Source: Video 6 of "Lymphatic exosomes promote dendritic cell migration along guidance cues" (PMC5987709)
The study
The authors collect extracellular vesicle fractions released by cultured human lymphatic endothelial cells, either unstimulated or treated with the inflammatory cytokine TNFα, and test whether these fractions affect the shape and movement of human dendritic cells.

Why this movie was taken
It belongs to a set of three (Videos 6, 7 and 8) of mature human monocyte-derived dendritic cells confined in a 6-µm-high space between a PDMS confiner and glass, with no directional guidance cue. The listed order of conditions is vesicle-free supernatant, vesicles from unstimulated cells, vesicles from TNFα-treated cells, so this one should be the vesicle-free supernatant control; the file carries no label confirming this. Single brightfield panel, 10× objective, no fluorescent marker. The methods give one image every 60 s at 37°C and 5% CO2; no clock is printed. A white scale bar is shown, but its length is not stated for the movie.

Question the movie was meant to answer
What shape do dendritic cells take, and how do they move, in this confined space under this condition?

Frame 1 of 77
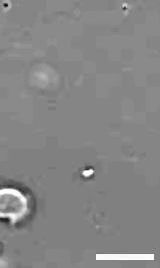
Mature dendritic cells carry antigen from tissue through lymphatic vessels to lymph nodes, so lymphatic endothelium is one of the surfaces they normally meet on the way. Here, human monocyte-derived cells are squeezed into a 6-µm gap that flattens them between two surfaces, and no gradient tells them where to go. In other work, confined dendritic cells move in an amoeboid way: branched actin makes the flat frontal sheets, which mainly help the cell choose a direction, while a formin-built actin pool and myosin II contraction at the rear do much of the work of moving the body (PMC9581539, PMC7395046). In other confined cells, friction against the walls can replace focal adhesions (PMC12019219). The experiment asks whether vesicles from lymphatic endothelium alter that behaviour. This movie is probably the vesicle-free control, showing the shape and movement the cells generate by themselves.

At the start, only one cell is clearly identifiable, and only part of it lies in view at the left edge. Its body is compact and rounded, with a short, blunt projection on its lower side and no long dendrites, so any polarity is weak or hidden outside the field. The paler, blurred disc above it could be an out-of-focus or poorly contrasted cell. The small refractile bodies are too small for intact dendritic cells and are probably debris. One frame cannot show whether anything is migrating.

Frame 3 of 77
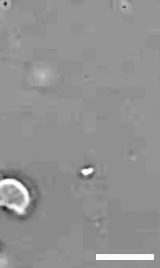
The dendritic cell at the edge of the field is remodelling its outline and shifting its body within about two minutes, so it is mechanically active without any directional cue. Its smooth, rounded margin advances toward the pale disc by roughly a quarter of the visible cell width, while the refractile particle nearby barely shifts, so drift cannot explain it. The opposite margin becomes oblique and slightly indented. Its blunt projection first merges into a thick corner, then reappears as a sharper point farther along the cell edge.

A rounded side moving forward with a pointed side behind would fit actin-driven expansion in front and actomyosin contraction at the rear, but this is a guess. The cell could instead be turning or reshaping in place, since the rest of it is out of view. The dark surround may be an optical halo rather than a thin lamella. The pale disc stays put, showing no sign of migration.

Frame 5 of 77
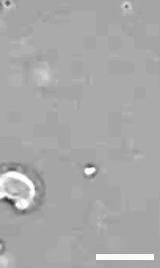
The dendritic cell keeps advancing on its rounded side at a fairly even pace over about two minutes, which favours slow translocation over reshaping in place. Debris and the pale disc shift slightly together, so part of the sideways displacement is drift, but the cell moves farther, and mostly toward the disc.

The surrounding dark band is broad along the advancing side but narrow behind. That asymmetry makes a thin lamella more plausible than it seemed earlier, although a halo may still contribute; the paler, more speckled look of the band is not evidence, because fixed debris loses contrast at the same time as the illumination or focus changes. If a lamella is there, branched actin is probably spreading a flat veil between the walls ahead of the thicker body.

Behind, the trailing margin stays concave and its pointed corner thickens into a rounded knob. This could be a tail being gathered in by actomyosin contraction, or a bleb or fold of membrane; brightfield cannot distinguish them. Because the cell is still cut off by the field edge, its full shape remains unknown.

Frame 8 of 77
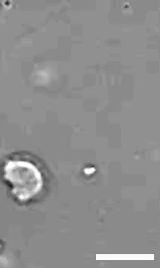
The dendritic cell is migrating persistently with no external cue: its whole body advances about a third of a cell width in roughly three minutes, at a fairly steady pace, while the debris and pale disc stay almost still. Drift or turning in place no longer explains this.

Now that the thick body is fully in view, the cell proves to be a compact crescent without long dendrites. Its convex side leads, and its notched, concave side trails between two corners. The knob I suggested might be a tail is better read as one of these side corners; it sharpens, broadens and then blends into the body without being left behind.

The speckled band keeps pace with the leading side and remains wider there than at the rear, strengthening the case for a thin lamella, despite some halo. Branched actin probably extends this front while myosin II contraction draws the rear inward, but neither is labelled here.

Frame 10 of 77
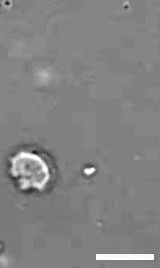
The dendritic cell keeps its front going while it remodels its rear. It advances roughly another third of a cell width in about two minutes, in nearly the same direction and perhaps slightly faster than before, while the debris and pale disc hold still. Its convex margin stays smooth, and the wide band ahead moves with it, again consistent with a thin lamella sliding between the walls.

The trailing side is less stable. Its single notch first cuts inward as a narrow cleft while the lower corner rounds off. A second indentation then appears farther along the underside, leaving a short lobe between two notches and a new corner beyond it. The lobe moves forward with the cell, so it is not a long, anchored tail. Uneven actomyosin contraction or local release from the walls could produce these indentations, though membrane folding is also possible. Persistent polarity therefore does not require a fixed rear shape. Dark patches inside the body could be nuclear texture or vacuoles.

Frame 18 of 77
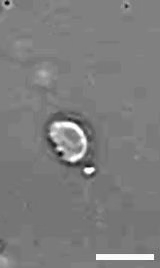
The dendritic cell keeps its polarity and speeds up, gliding a little more than one cell width in about eight minutes, roughly half again the pace of its first minutes in view. Its heading also changes: after a few minutes it swings some 20° away from its upper flank, then turns partly back, all without a cue. It has settled into a half-moon to oval shape, broader across its path than along it, with no long dendrites or trailing tail. This resembles fan-shaped lamellar migration, in which branched actin typically spreads a wide front while myosin II gathers in the rear. The speckled band still travels wide ahead and narrow behind, as that would predict.

The trailing edge repeatedly folds and smooths. Its lobe is drawn in, the margin becomes nearly straight, and new notches then open and shift along it while the cell keeps moving. Contraction and detachment there are probably local and brief.

A pale-edged oval now persists in the front half of the body, perhaps the nucleus or a large vacuole. The front's flank reaches the refractile particle without visibly displacing or engulfing it.

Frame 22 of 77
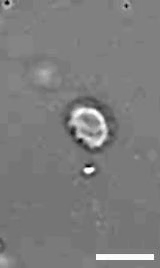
The dendritic cell keeps migrating without a cue, covering about two-thirds of its width in four minutes in even steps, with a slight turn toward its upper flank. The band around it does not clearly widen; it simply stays about half again as broad along the front as along the rear while the cell moves on. That steady asymmetry fits a lamella, probably of branched actin, spread ahead of the thick body, but a halo around a sloping front edge could still contribute.

The rear stays the restless side. Two notches reform along it; one opens into a broad concavity as the neighbouring corner sharpens, then shallows as that corner blunts. This fits brief local contraction and release, although myosin II is not visible.

Inside, a second dark crescent now lies behind the front oval, possibly another lobe of the nucleus or a separate vacuole. The cell leaves the refractile particle in place, with no visible uptake. Mature dendritic cells generally have reduced endocytic uptake (PMC7395046), but a brief flank contact cannot test that.

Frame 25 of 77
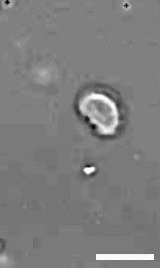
The dendritic cell keeps migrating, covering about half a cell width in three minutes while the debris and pale disc stay put, and tilts its heading about 15° further toward its upper flank. It becomes more bean-shaped, slightly shorter along its path and longer across it, as its rear flattens and then turns concave. The two rear notches fade towards a straighter margin with one main indentation, then a pair reappears as the lower corner swells into a blunt, squared lobe. Local actomyosin contraction probably gathers this edge unevenly, without disturbing the front.

The front band stays broad and now contains a faint arc parallel to its outer margin. This could be a ruffle or fold in the lamella, though an optical fringe could look similar.

Inside, the front oval and rear crescent blend within minutes into one elongated region with a paler centre. That makes the separate vacuole I suggested less likely; a deformable, lobed nucleus or changing cell thickness fits better, but neither is labelled.

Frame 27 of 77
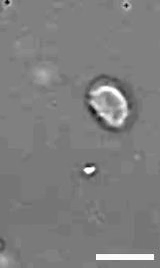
The dendritic cell retracts the squared lobe at its rear while its front keeps advancing about a third of a cell width in two minutes, close to its earlier pace and heading. Within the first minute the lobe narrows to a rounded corner and the two rear notches flatten into a nearly straight margin. That lobe was therefore a brief lag in gathering the rear, probably ended by local actomyosin contraction or release from the walls, rather than the start of a lasting tail.

In the next minute a cleft opens at the opposite rear corner, where the lamella meets the body, and interrupts the body's bright rim. This could be a fold or local thinning as the flank is drawn in; brightfield cannot tell which.

The presumed lamella stays broad ahead of the body. Inside, the elongated region separates again into a large front oval and a smaller rear patch. This reversal suits a deforming lobed nucleus or shifting cell thickness, but settles neither.

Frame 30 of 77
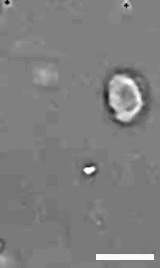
The dendritic cell steers while it moves: its long axis swings by about a quarter of a right angle or a little more, and its front turns away from the upper flank, without a break in migration. It covers roughly half a cell width in three minutes, in fairly even steps.

The presumed lamella shifts with the turn. In the first minute the thick body fills much of the wide band along the upper flank, leaving the broadest band on the side that now leads. This probably reflects actin assembly shifting along the front, with no external cue, rather than a new front being built.

The cleft at the upper rear corner closes during that same step, so it was a brief fold or local thinning. The rear becomes straighter; then, in the last minute, a notch isolates a smooth, rounded lobe at the lower corner. It could be another lagging corner or a bleb pushed out by contractile pressure. The internal oval and darker patch turn with the body, so they belong to its interior, but their identity remains open.

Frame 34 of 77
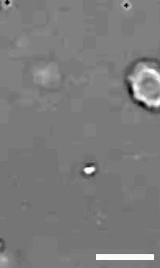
The dendritic cell keeps crawling but steers back toward its upper flank, so the previous turn was a swing in heading rather than a lasting new course. It covers roughly three-quarters of its short width in four minutes, and its motion tilts increasingly toward that flank. As it does so, a paler zone opens there between the thick body's rim and the outer margin. This is probably lamella spreading again as actin assembly shifts along the front, although the leading edge has now passed out of view.

At the rear, the rounded lobe blends into the body within a minute, which fits a brief lagging corner or a retracting bleb. The rear then indents, straightens and becomes scalloped, while a small point persists at its upper corner for the last two minutes. That point could be a last attachment or a membrane fold being drawn in. Inside, the oval and patch give way to a rounder region with a paler centre, again compatible with a deforming nucleus or changing thickness.

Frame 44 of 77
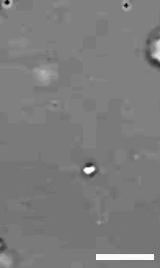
The dendritic cell keeps migrating and carries its turn toward the upper flank further, so persistence here means continuous motion along a curving path rather than a fixed heading. For about five minutes it heads out of the field and toward that flank together. Over the next five its sideways exit nearly stops, while its visible margin keeps sliding along the field edge by a fraction of a cell width. A sideways spread of the cell could contribute, and with most of it hidden, speed can no longer be judged.

The point at the upper rear corner smooths away within about three minutes, favouring a brief fold or late attachment over a lasting tail. The scalloped rear later becomes a smooth curve, and a broad band lies outside the thick body on its upper flank. This is probably lamella repositioned by local actin assembly as the cell turns, though only a sliver shows.

The pale disc has stayed put throughout, so nothing suggests it is a migrating cell.

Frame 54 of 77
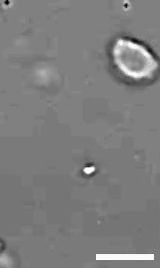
The dendritic cell completes a wide turn and crawls back into the field, so its path loops without any external cue. Some margin stays in view at the edge throughout, so this is probably the same cell, although a second one cannot be fully excluded. It first continues past its upper flank, then swings inward and finally heads back toward the refractile particle, nearly opposite to the direction in which it left, covering roughly two-thirds of its short width in the last three minutes. Its earlier stalled exit was therefore probably part of this turn rather than sideways spreading.

The cell's lower side changes role during the turn. At first it carries a dark, narrow border like a rear; within about three minutes a broad, speckled band spreads there, and this side then leads, while a straight margin with a strong, narrow border forms opposite. Because the broad band changes sides with the heading, fixed uneven illumination cannot explain it, which strengthens the case for a lamella. One front may have swept round with the cell through biased actin assembly, or a new one may have formed near the former rear; too much of the cell is hidden to decide.

As the cell emerges, it is oval and without dendrites; it then regains its half-moon form, with pointed corners where the rear is probably being gathered in. Two inner patches again merge into one paler region.

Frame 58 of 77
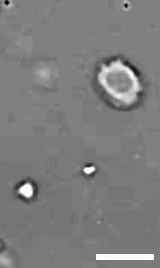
The dendritic cell keeps its new front and crawls toward the refractile particle on a nearly straight heading, so its wide turn has settled into directed travel again without any cue. It covers almost one short width in four minutes, with one slower step in the third minute. The presumed lamella stays broad ahead, and in the last two minutes a paler patch forms between its margin and the thick body. This could be a ruffle, or cytoplasm moving into the flat veil. The rear flank stays nearly straight with a narrow dark border. The upper corner blunts and broadens, then turns jagged, probably as membrane is drawn in unevenly.

A second, much smaller refractile body enters near the opposite edge. It is absent for the first minute, pauses while its outline lengthens, then jumps several times farther in one minute than the dendritic cell moves. Because nearby debris stays still, a small motile cell, perhaps a lymphocyte, is plausible, but a loose particle pushed by flow remains possible.

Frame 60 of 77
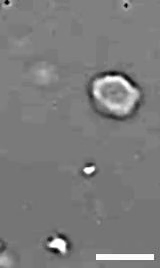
The dendritic cell keeps crawling along the heading it took after its wide turn, covering about a third of its short width in two even steps. As it goes, it shortens along its former long axis into a rounder, angular shape. Its jagged upper corner smooths within the first minute, supporting uneven membrane gathering rather than a lasting attachment, while a new point forms at the other rear corner. The paler patch ahead first blends with the thick body, then a pale wedge reopens on the leading flank. The body may be catching up with the lamella before it spreads again, presumably by actin assembly.

The small refractile body keeps moving about five times farther per minute than the dendritic cell. Its path bends while its outline changes from triangular to notched, then arched, as nearby debris stays still. This strengthens the case for a fast, deforming cell, perhaps a lymphocyte, although a particle tumbling in flow is not excluded. The two make no contact.

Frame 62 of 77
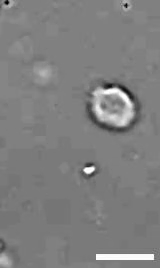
The dendritic cell keeps its polarity and crawls on past the pale disc toward the refractile particle, covering about a third of its short width in two nearly even steps. Meanwhile it redistributes its thick body over the leading flank. In the first minute a concave gap separates the body from the outer margin there; in the next the body fills it and the cell becomes rounder. The body therefore seems to catch up again with ground the lamella had already spread over.

The new rear point blunts and is gathered in, like earlier ones. At the opposite rear corner, a sharp tip becomes a paler, ragged projection that interrupts the dark border. It may be membrane still held to a wall, a fold or a small bleb.

The small refractile body curls into a hook, moves only about twice as far as the dendritic cell in the first minute, then is gone, probably across the nearby field edge. Its changing pace and curling favour a small motile cell, without excluding a tumbling particle. It never touches the dendritic cell.

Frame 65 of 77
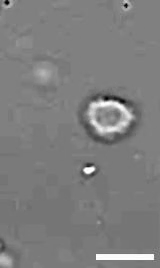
The dendritic cell keeps its front but slows as it spreads sideways. It covers roughly a quarter of its width in three minutes, in fairly even steps, and still heads broadly toward the refractile particle. The thick body shortens along its path while the band around it widens at the front and flanks and stays narrow at the rear. This fits a flat lamella, probably pushed out by branched actin, spreading faster than the body follows.

At the rear corner, the ragged projection first becomes a pale triangular flap that moves outward and forward, then is gone a minute later. That argues against my suggestion of membrane held to a wall, and favours a fold, ruffle or brief bleb. A pale patch then bulges from the leading side of the body and shrinks to a small wedge, perhaps a passing ruffle or thickening in the lamella. The opposite flank sharpens to a point, but no lasting tail or dendrite forms.

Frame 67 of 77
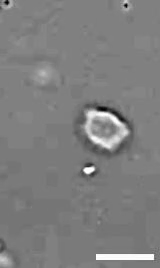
The dendritic cell picks up speed again, moving about a quarter to a third of its width in two fairly even steps, more per minute than during its recent sideways spread. The debris stays still. The small wedge on its leading side, which I called a passing ruffle, instead persists: it narrows into a short spike reaching into the presumed lamella, and a minute later the thick body has a broad, angular corner there. Cytoplasm probably flowed into a local thickening or fold of the actin-supported veil, so the body caught up where the lamella was already spread.

The rear straightens into an oblique edge with a narrow, strong dark border, between a newly sharpened upper corner and a flank point that blunts, then re-forms. Actomyosin tension along that edge could produce this shape, though uneven release from the walls could too. The lamella still surrounds the front and has not reached the refractile particle, and neither corner lengthens into a tail or dendrite.

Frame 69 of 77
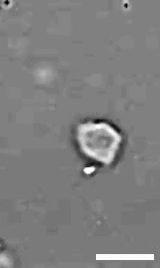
The dendritic cell keeps crawling without a cue, covering about a third of its width in two nearly even steps, and its front now comes up against the refractile particle. The dark border ahead of the body merges with the particle's own halo, so overlapping fringes could mimic contact. The particle stays in place, with no sign of being pushed or taken up.

The presumed lamella narrows on the side facing the particle as the thick body moves up behind it, so the body is probably catching up again with ground already covered. In the first minute a notch forms beside a blunt lobe on this leading side; in the next it straightens, leaving a pointed corner that extends past the particle's flank. The lobe probably reflects uneven actin-driven advance, but whether the particle locally hinders the front cannot yet be judged.

The rear corners blunt and then sharpen again, while the narrow, strong border between them persists, consistent with continued tension there. No tail or dendrite forms.

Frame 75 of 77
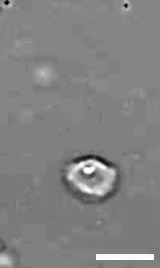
The dendritic cell crawls straight over the refractile particle without being stopped or diverted, which answers whether the particle blocks its front. The cell covers roughly three-quarters of its width in six minutes, in fairly even steps. The particle stays fixed relative to the debris while the leading edge, then the thick body, passes across it, so it ends up beneath or within the rear half of the cell outline. It is probably stuck to a wall and the soft cell deforms around it. Because it is not carried along, nothing indicates uptake, although brightfield cannot show whether membrane has wrapped it.

The front changes briefly at the encounter: a bright bead appears beside the particle for a minute, probably a small ruffle or bleb. About midway, the body's margin turns ragged, with several lobes and notches, then smooths into an oval that is broad across its path. Uneven contraction or protrusion could cause this, but a link to the particle is only a guess. The presumed lamella re-forms wide ahead, and the strong rear border persists.

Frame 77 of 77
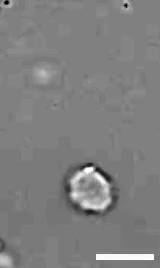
The dendritic cell keeps crawling and has almost left the refractile particle behind. The particle stays where it was while the cell body advances about a quarter of its width in two similar steps, so the particle now sits in the rear margin. This strengthens the case that the cell slid over a stuck object without carrying it away, though complete release is not seen.

In the second minute the rear advances less than the front and peaks at the particle. Membrane may be briefly caught there, although the particle's own halo could exaggerate the point. The body narrows across its path, lengthens along it and fills much of the presumed lamella, again catching up with its front. A flank notch opens and then shallows, probably through brief local contraction.

Overall, this one cell stays compact, without lasting dendrites, and migrates and turns without a cue. Judging what vesicles change requires the companion movies and many more cells.

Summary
A confined dendritic cell generates its own polarity and travels without a guidance cue. In other work on confined dendritic cells, branched actin builds the frontal sheet, which mainly helps choose direction, while formin-built actin and myosin II at the rear do much of the work of moving the body (PMC9581539, PMC7395046); none of these is labelled here. The cell enters at the field edge and by 17 min (frame 18) is a compact half-moon, led by its convex side, with a probable lamella ahead. It speeds up by about half over the first 13 min, then mostly crawls one cell width (its broad dimension) every 7 min, while its trailing edge repeatedly indents and smooths. Between about 26 and 33 min it swings its heading away from its upper flank and back, then largely leaves view. It, or less likely another cell, loops back in by 53 min (frame 54), heading nearly the opposite way, with its broad band now on the opposite side. The thick body repeatedly fills ground the lamella has already covered. It slows to roughly half pace around 62–64 min, then recovers. From about 68 min it crawls across a stationary particle, which lies at its rear margin at 76 min (frame 77). A smaller, faster body crosses at about 55–60 min.

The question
The movie answers partly. This dendritic cell takes a compact form, varying between half-moon, oval and nearly round, with brief corners, lobes and notches but no lasting dendrites or tail (frames 18, 62 and 77). Whenever its motion can be followed it never stops, covering about a tenth of a scale-bar length per minute at its usual pace. It follows gently curving, nearly straight stretches, with net displacement about 97–98% of path length (frames 9–33 and 54–77), joined by one wide turn. That turn (frames 34–54) is mostly hidden, so its speed and polarity there are unknown. The single cells in Videos 7 and 8 look different: one carries a fringe of short protrusions, the other long pointed extensions, and they cover roughly three-quarters and half as much of a scale-bar length per minute. That agrees with this being the smoother control, but it is one cell per movie, focus differs, and neither the conditions nor the bar lengths are stated. Any effect of vesicles requires many tracked cells.

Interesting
The thick body intermittently catches up with its probable lamella (frames 58–62 and 67–69). Front extension and body transport may be only loosely coupled. In other confined dendritic cells, a central actin pool trades off against actin at the protrusions (PMC12307229), which could produce such alternation. I am moderately sure of the pattern. The broad band changing sides with the cell's heading supports a lamella, although optical halo contributes. Imaging F-actin, membrane and nucleus together, with partial inhibition of Arp2/3, formins or myosin II, would test it.

The rear remodels repeatedly while the front persists (frames 8–30). Local contraction and release may gather the rear without resetting polarity. I am confident of the shape changes, not their cause. Myosin II imaging alongside interference reflection microscopy, which shows close contact with the glass, would separate contraction from detachment.

The cell crosses the particle without carrying it away, slowing or turning markedly (frames 69–77). A deformable cell may pass small fixed obstacles without taking them up. Crossing is fairly certain; absence of membrane wrapping is not. Fixed beads of several sizes, with confocal membrane imaging and a stiffer-nucleus comparison, would show what limits passage.

